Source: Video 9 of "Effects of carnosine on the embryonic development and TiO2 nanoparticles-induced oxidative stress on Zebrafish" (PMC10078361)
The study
The authors keep zebrafish embryos, one per well, in carnosine (0.1, 1, 10 or 20 mM) or in titanium dioxide nanoparticles, observe them every 24 h up to 96 hours post fertilization (hpf), and later test carnosine together with the nanoparticles in an oxidative stress assay.

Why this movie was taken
It belongs to a set of ten showing untreated and carnosine-exposed animals at 48 and 72 hpf. This one is captioned 20 mM carnosine, the highest dose, at 48 hpf; no label in the frames confirms this. It is a single colour view through a binocular microscope, with no fluorescent marker; dark areas are not a stain described in the paper. No strain is named. Wells were kept at 26 ± 1°C and the solution was renewed every 24 h. Frame interval, playback speed and scale are not given; many frames are repeats. The "clideo.com" text is a video-editing watermark.

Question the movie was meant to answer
What are the form and activity of an embryo at 48 hpf in 20 mM carnosine, including body shape, any movement and any visible heartbeat?

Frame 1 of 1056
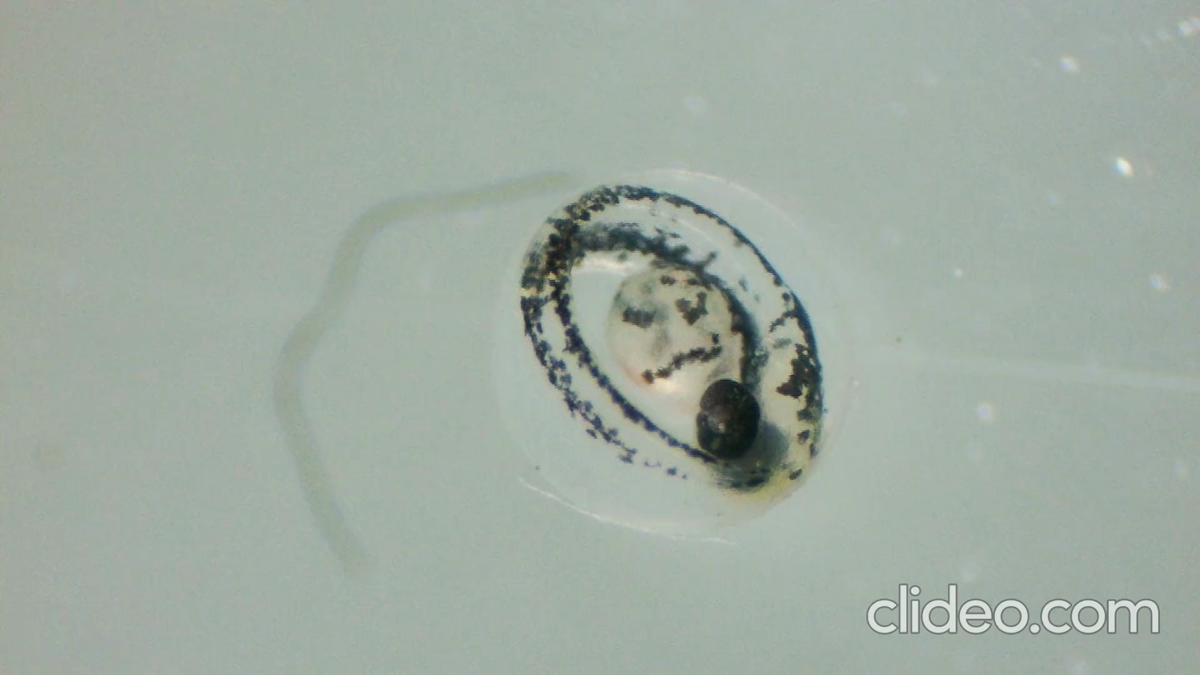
The animal is a zebrafish embryo still inside its chorion, the thin clear envelope faintly visible around it. By this stage an embryo normally has a beating heart, circulating blood and trunk muscle driven by spinal motor circuits, while yolk supplies its nutrients. Hatching gland enzymes and body movements later free it, typically at about 48 to 72 hpf, and somewhat later in cooler water such as the 26°C used here. Carnosine, a histidine-containing dipeptide, buffers pH, binds metals and scavenges reactive species; the experiment asks whether its highest dose, 20 mM, disturbs form or activity.

The embryo is well past the basic body-plan stage. Its retinal pigment epithelium has made enough melanin to blacken the eye, and neural crest-derived melanophores line the trunk and tail and dot the yolk sac. The yellowish cast over the head probably comes from xanthophores. The long tail curls around the body and back past the head, as expected of an elongated axis confined by the chorion, so this curve alone is not evidence of deformity. The rounded yolk remains substantial, and a faint reddish tint at its edge may be blood. The tissues look clear rather than opaque, arguing against widespread death, but one frame cannot show heartbeat or movement.

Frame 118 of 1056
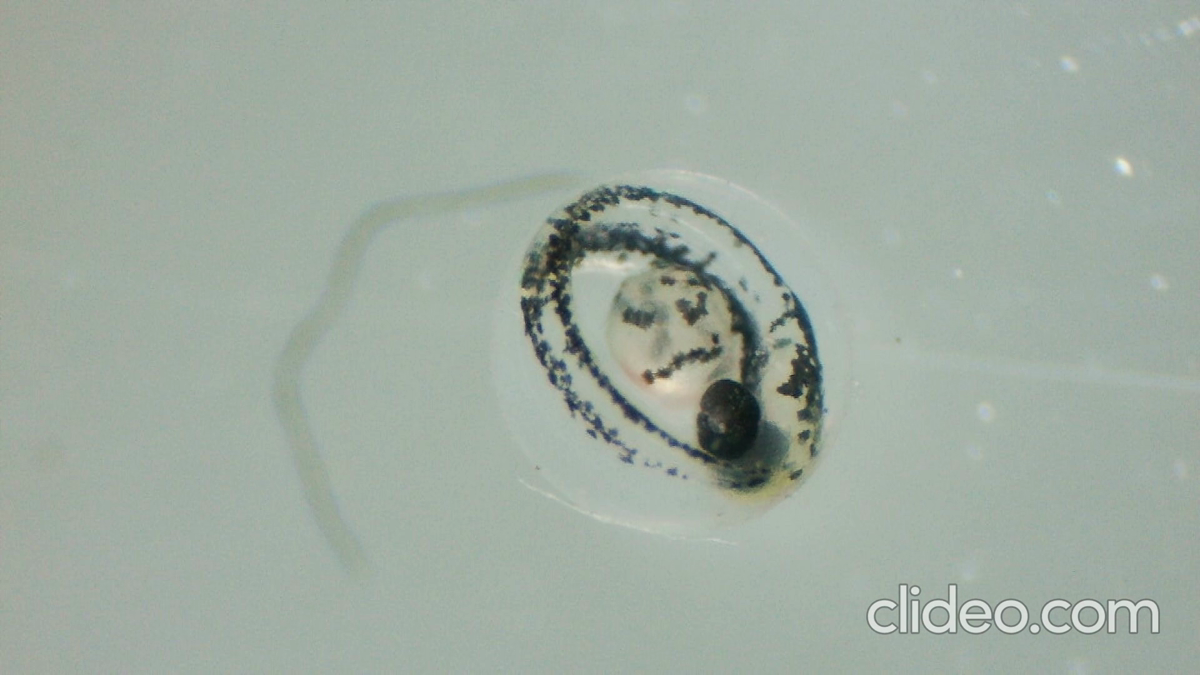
The heart is probably beating while the embryo lies at rest. Between the yolk and the eye, where the heart should lie, one small area becomes redder and darker as its neighbour becomes paler, then the two reverse, several times across the distinct pictures of this interval. Nowhere else in the animal does tint alternate like this, so the likely cause is blood moving between heart chambers, probably atrium and ventricle, or a blood-filled wall moving in and out. The change is faint and irregularly sampled, so it supports a beat without giving its rate.

The trunk and tail hold the same curl, the eye does not turn and the yolk keeps its outline, so the trunk muscle produced no visible coil or twitch. This stillness does not show that carnosine has paralysed the embryo. In other zebrafish work, spontaneous coiling arises at about 17 hours and the integrated coils follow at 27 to 36 hpf (PMC10293418), so long quiet spells near 48 hpf are unsurprising. The interval holds only about sixteen different pictures, each held longer than the last, so a brief twitch could fall between them. The melanophores keep their pattern and spread, and the tissues remain clear, with no sign of deterioration.

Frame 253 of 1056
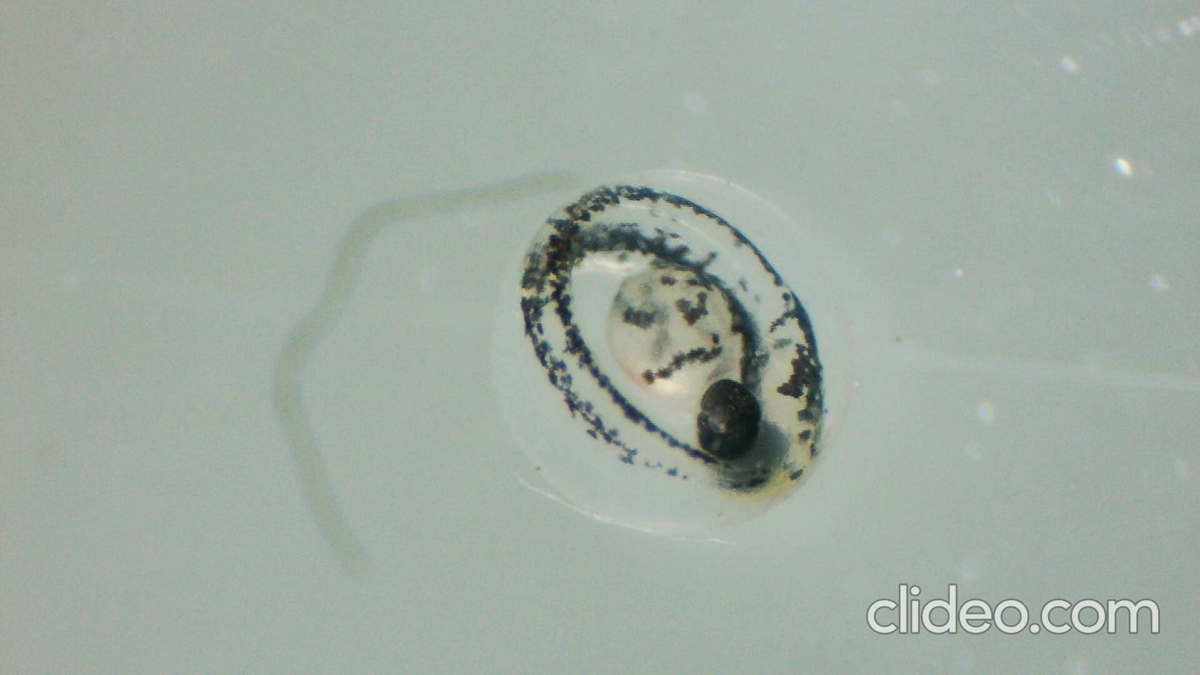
The heart area between yolk and eye keeps changing while the body rests. In the four new pictures of this interval it switches between its two states, redder next to the yolk with the neighbouring strip pale, then the reverse, and back again. That adds to the evidence for a working heart, although pictures this far apart cannot give a rate or show whether the rhythm is regular.

No trunk contraction, tail flick or eye rotation is visible. Trunk and tail stay folded along the same path inside the intact chorion, so no hatching attempt is visible either. Brief movements between pictures could be missed, and the pause cannot be assigned to carnosine without a touch test.

The faint reddish patch where the yolk meets the head stays in place and shows no cycle of its own above image noise. If it is blood, it probably marks the inflow crossing the yolk surface toward the heart, where a steadier column of blood would change less than a beating chamber. The yolk keeps its outline and the tissues stay clear, giving no sign of acute collapse.

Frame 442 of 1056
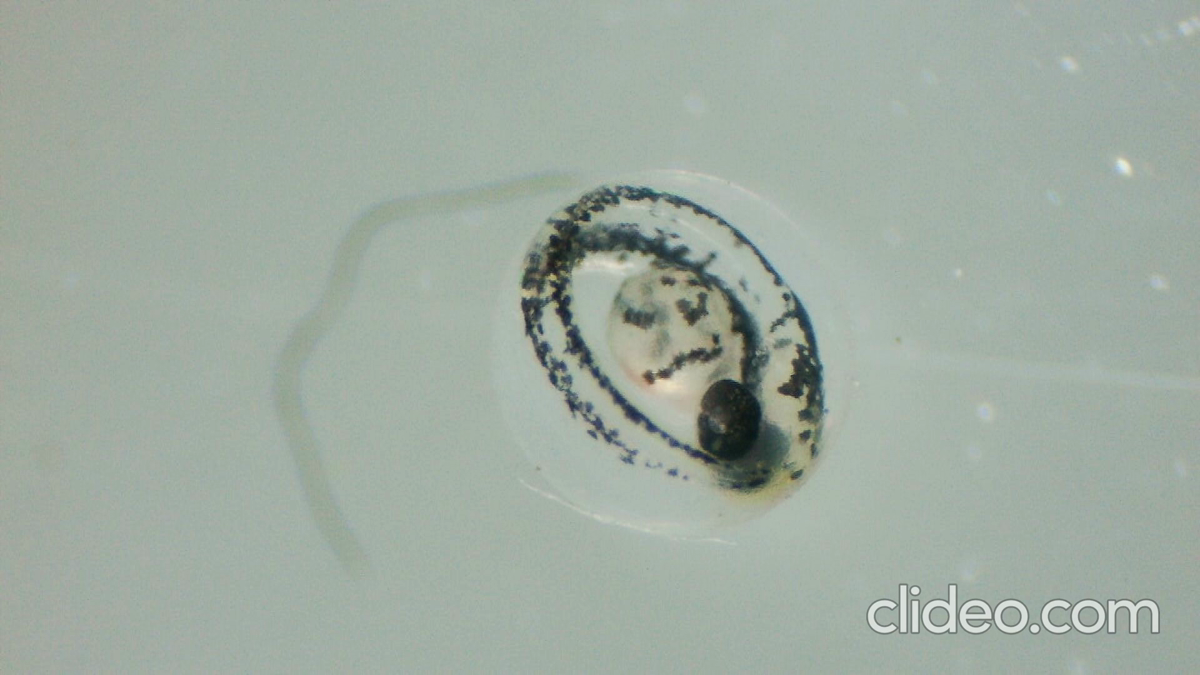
The embryo is still resting inside the chorion. Its trunk, tail and eye hold the same positions, apart from a creep far too small to be a muscle movement, and the melanophores on trunk and yolk keep the same pattern, so there is no sign of contraction or of the body rolling over.

Only three new pictures span this interval, so the match is weaker evidence of rest than its length suggests. A vigorous coil would probably have left the embryo displaced in the fluid around it, but a twitch that relaxed back to the same place could be missed. Resting motor circuits remain a sufficient explanation, without invoking an effect of carnosine.

The heart area between yolk and eye differs between the last picture and the first new one, then takes intermediate states that do not stand out from image noise. With so few samples this fits a heart caught partway through its cycle, but it cannot show whether the beat has slowed. The reddish patch at the yolk edge is steady, the yolk has not collapsed and the tissues have not clouded, so the embryo shows no visible deterioration.

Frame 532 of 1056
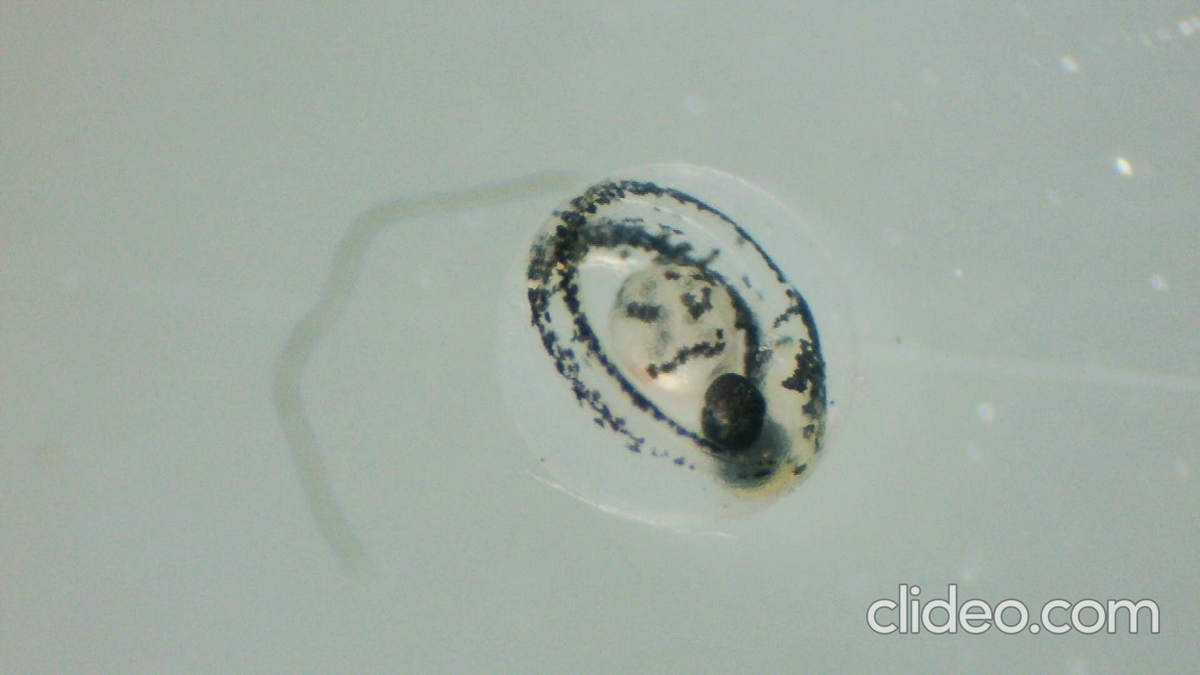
The embryo and its chorion have rolled slightly together, the first clear displacement in the movie. The surrounding debris stays in place, so it is not camera drift. The tail loop and the nearby edge of the chorion moved almost twice as far as the eye and yolk, while the back of the trunk moved least. That gradient suits the whole capsule turning, with parts lying at different heights moving by different amounts, better than a tail sliding past its envelope. The curl is otherwise kept, so no contraction or hatching attempt is captured.

The change occurs between two successive pictures, after a long hold in which the embryo had barely crept, so slow drift at the earlier rate cannot explain it. A trunk twitch in the unseen gap could have pushed on the chorion and rocked it, with the body then relaxing to its earlier posture. A small current or a nudge to the well could do the same without muscle activity. The shift therefore makes movement possible but does not demonstrate it, and it says nothing specific about carnosine.

The reddish patch at the yolk edge keeps its size and depth of tint. The turn changes the view of the heart area, so this single new picture cannot be read for a beat. The tissues remain clear and the yolk intact.

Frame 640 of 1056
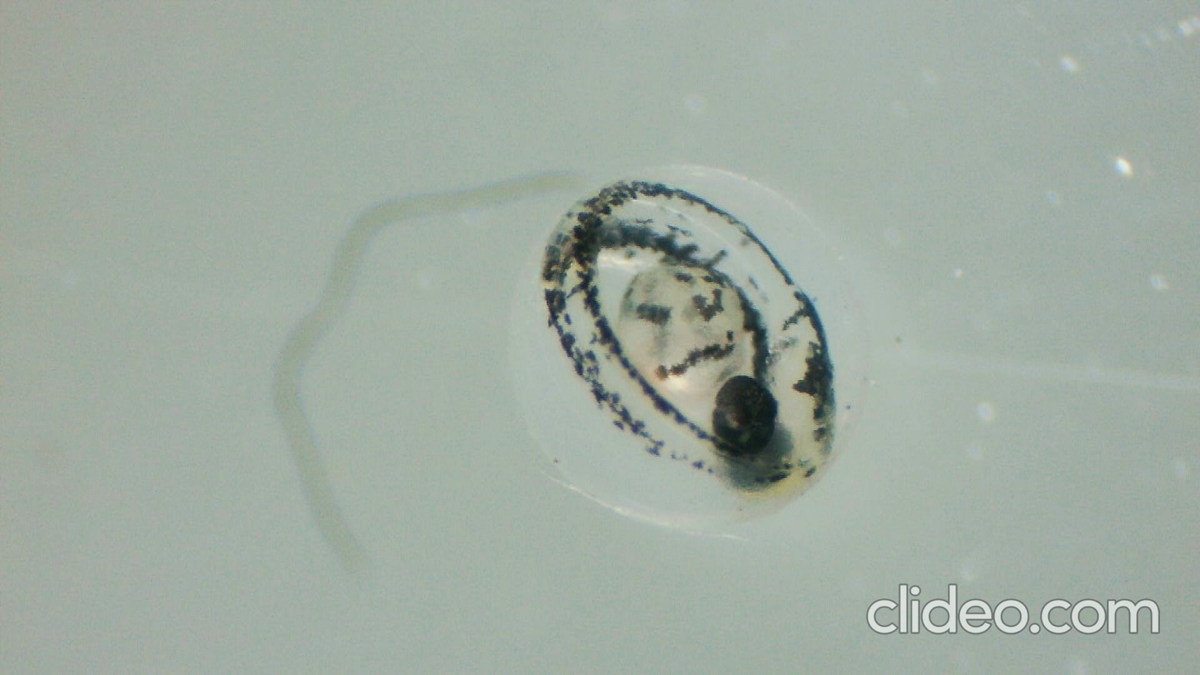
The embryo and its chorion have rolled again, mostly sideways, while the surrounding debris stays put. The tail loop and the nearby edge of the chorion moved nearly twice as far as the eye and yolk, and the back of the trunk least, the same gradient as in the first displacement. The tail's pigment rows therefore shift relative to the eye and now lie closer to the yolk in this view. Because the chorion edge moved almost as far as the tail, turning of the whole capsule is a better reading than a change of posture inside it. The overall curl is kept, and no coil, tail flick or hatching attempt is captured.

This second step again falls between two successive pictures and is larger than the first. It could reflect a brief trunk contraction pushing against the chorion, but a current or nudge, or a loosely balanced capsule settling further after the first disturbance, would look the same. None of these points to a specific action of carnosine.

The reddish spot beside the yolk melanophores persists and looks slightly smaller, which the new viewing angle and the approaching tail can explain. The same turn prevents a comparison of the heart area with earlier pictures. The clear tissues and intact yolk still argue against gross deterioration.

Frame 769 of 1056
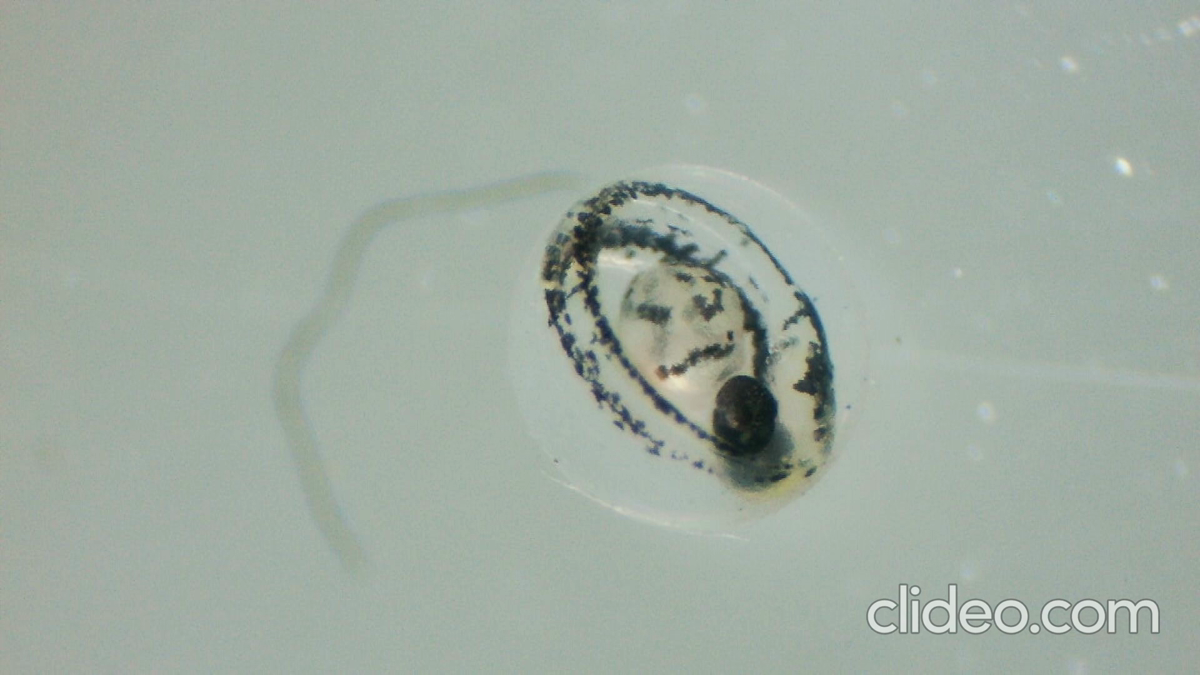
The embryo is at rest again, and has stayed in the position it reached by the previous frame. Its trunk, tail, eye and pigment rows keep the same alignment to each other and to the chorion, so no contraction, roll or hatching attempt is visible. Only one new picture supports this, so a brief twitch that returned to the same place could be missed.

The displacements look like steps separated by stillness. That fits isolated trunk twitches, as motor circuits often behave at this age, but a brief disturbance of the well would fit equally well. An effect of carnosine cannot be separated from either.

The presumed heart area between yolk and eye again differs from the preceding picture, in the same two-part pattern seen before the embryo rolled. This suggests that the heart is still working, but one pair of faint pictures is weak evidence and gives no rate. The reddish spot at the end of the yolk's melanophore row stays in place with only noise-level differences in tint. The tissues are still clear and the yolk intact.

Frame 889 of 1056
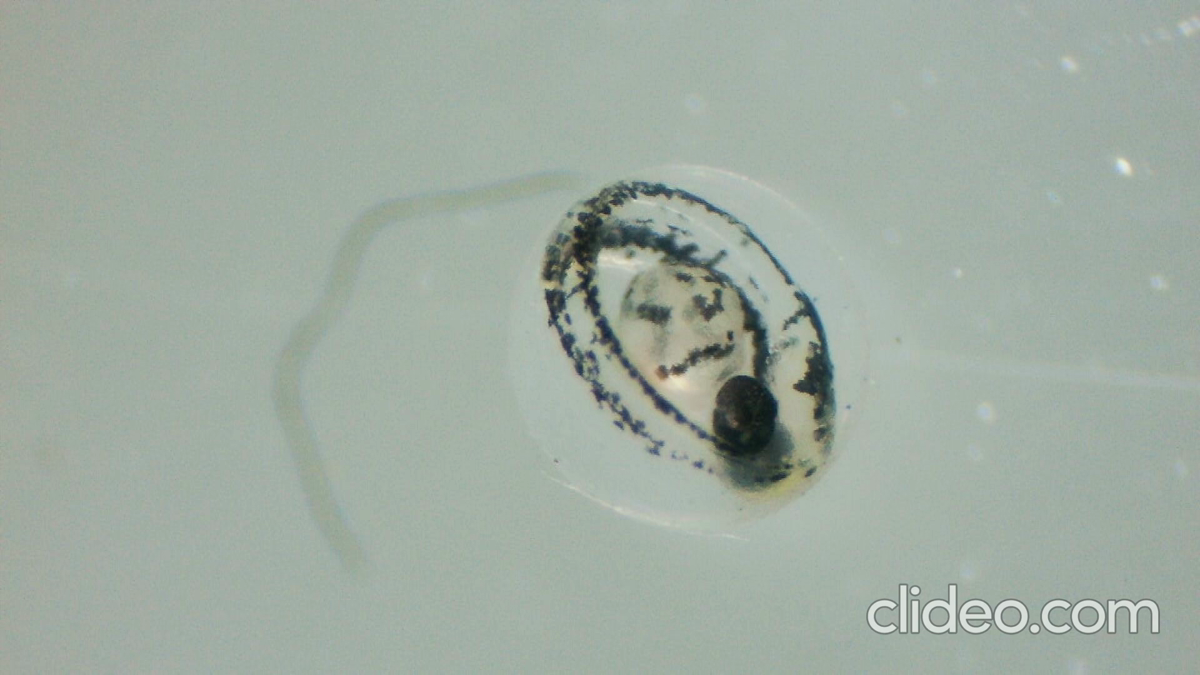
The embryo shows no change here, but this interval holds no new view of it: the picture is the one already seen at the previous note, held on screen. The matching trunk, tail, eye and chorion therefore do not lengthen the observed rest, and they say nothing new about whether trunk twitches or outside nudges caused the earlier steps.

For the same reason, the unchanged heart area and reddish spot cannot be taken as a pause in the beat or in blood flow. The motor circuits may be quiet between bouts, but neither that nor reduced excitability in carnosine is tested. The yolk looks rounded and the tissues clear only as they did in that same picture.

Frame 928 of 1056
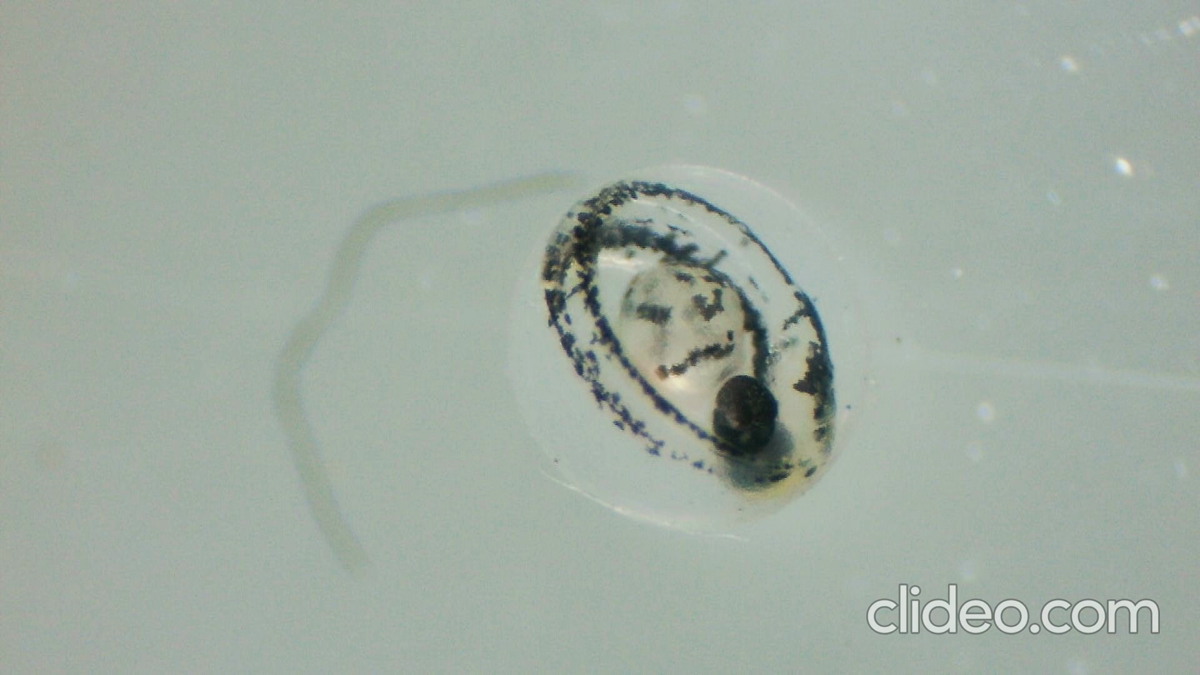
The embryo remains at rest. This is a genuinely new picture, and its trunk, tail and eye hold the same alignment inside a chorion that has not moved, so neither a trunk contraction nor an outside disturbance has left a trace. It is only one more sample of the pause since the second displacement, so a brief twitch could have been missed. Quiet motor circuits between bouts are still a sufficient explanation, and reduced excitability in carnosine is still untested.

The heart area between yolk and eye shows no difference above image noise from the picture before it. Two pictures can fall at similar phases of the beat, so this does not show that the heart has stopped. The reddish spot at the end of the yolk's melanophore row is in the same place and perhaps slightly paler, but by no more than its earlier variation. The yolk outline and clear tissues are unchanged, with no visible sign of deterioration.

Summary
The animal is a zebrafish embryo living on yolk inside an intact chorion. Retinal pigment epithelium has blackened the eye, and melanophores line the trunk and tail and dot the yolk. The tail curls past the head, as an elongated axis must within a closed envelope. Between yolk and eye, two small neighbouring areas alternate in redness, so the heart is probably beating and shifting blood between its chambers.

The embryo rested from frame 1 through 442, with no trunk, tail or eye movement beyond a negligible creep. Embryo and chorion then rolled slightly as a capsule between 442 and 532, and further between 532 and 640, the tail and nearby chorion edge moving nearly twice as far as the eye. They were still again at 769 and 928; 889 repeats the picture shown at 769. Brief trunk twitches could have caused these steps, but so could a nudge or current. The movie holds fewer than thirty different pictures, each held longer as it proceeds, so late stretches are barely sampled. The yolk stayed rounded and the tissues clear, without visible deterioration.

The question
The movie answers partly. Form is the clearest part: frames 1 through 928 show a well-pigmented embryo with an elongated axis, intact yolk and no obvious gross malformation, though the curl and the chorion hide subtle axial defects. Activity is low, with two small displacements (442 to 532 and 532 to 640), but no contraction was caught, so self-generated movement is possible rather than shown. A heartbeat is probably visible: the alternating redness recurs across frames 1 to 303, strongest before 253, and weakly between 640 and 769. The sparse pictures give no rate or rhythm. The study's 10 mM embryo at 48 hpf shows the same kind of alternation far more clearly. One embryo per dose cannot reveal an effect of carnosine.

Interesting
First, two neighbouring areas at the heart's position redden in opposition while the rest of the animal is steady. This probably reports blood moving between atrium and ventricle, although one moving wall could produce part of it. Confidence is moderate to high for a beat and low for which chamber is which; high-speed video of the same view, or a cardiac reporter, would settle rate and chambers.

Second, the embryo and chorion moved in steps separated by rest (442 to 640, then still at 769 and 928). The untreated, 0.1 mM and 10 mM movies at 48 hpf show only slow creep, but one animal each is no comparison of activity. The steps could be isolated motor bouts pushing on the envelope. Confidence is low to moderate; continuous timed video, touch tests and a muscle-paralysed control would separate twitches from outside disturbance.

Third, the chorion remains closed, as it does in the untreated embryo at 48 hpf. Zebrafish hatching enzyme is a zinc metalloprotease (PMC5666495) and carnosine chelates zinc (PMC13603265), so high doses could in principle slow hatching. The animals in the untreated and 20 mM movies at 72 hpf are both free of the chorion, which argues against a strong block. This remains speculative; hatching curves with and without added zinc, plus enzyme assays, would test it.

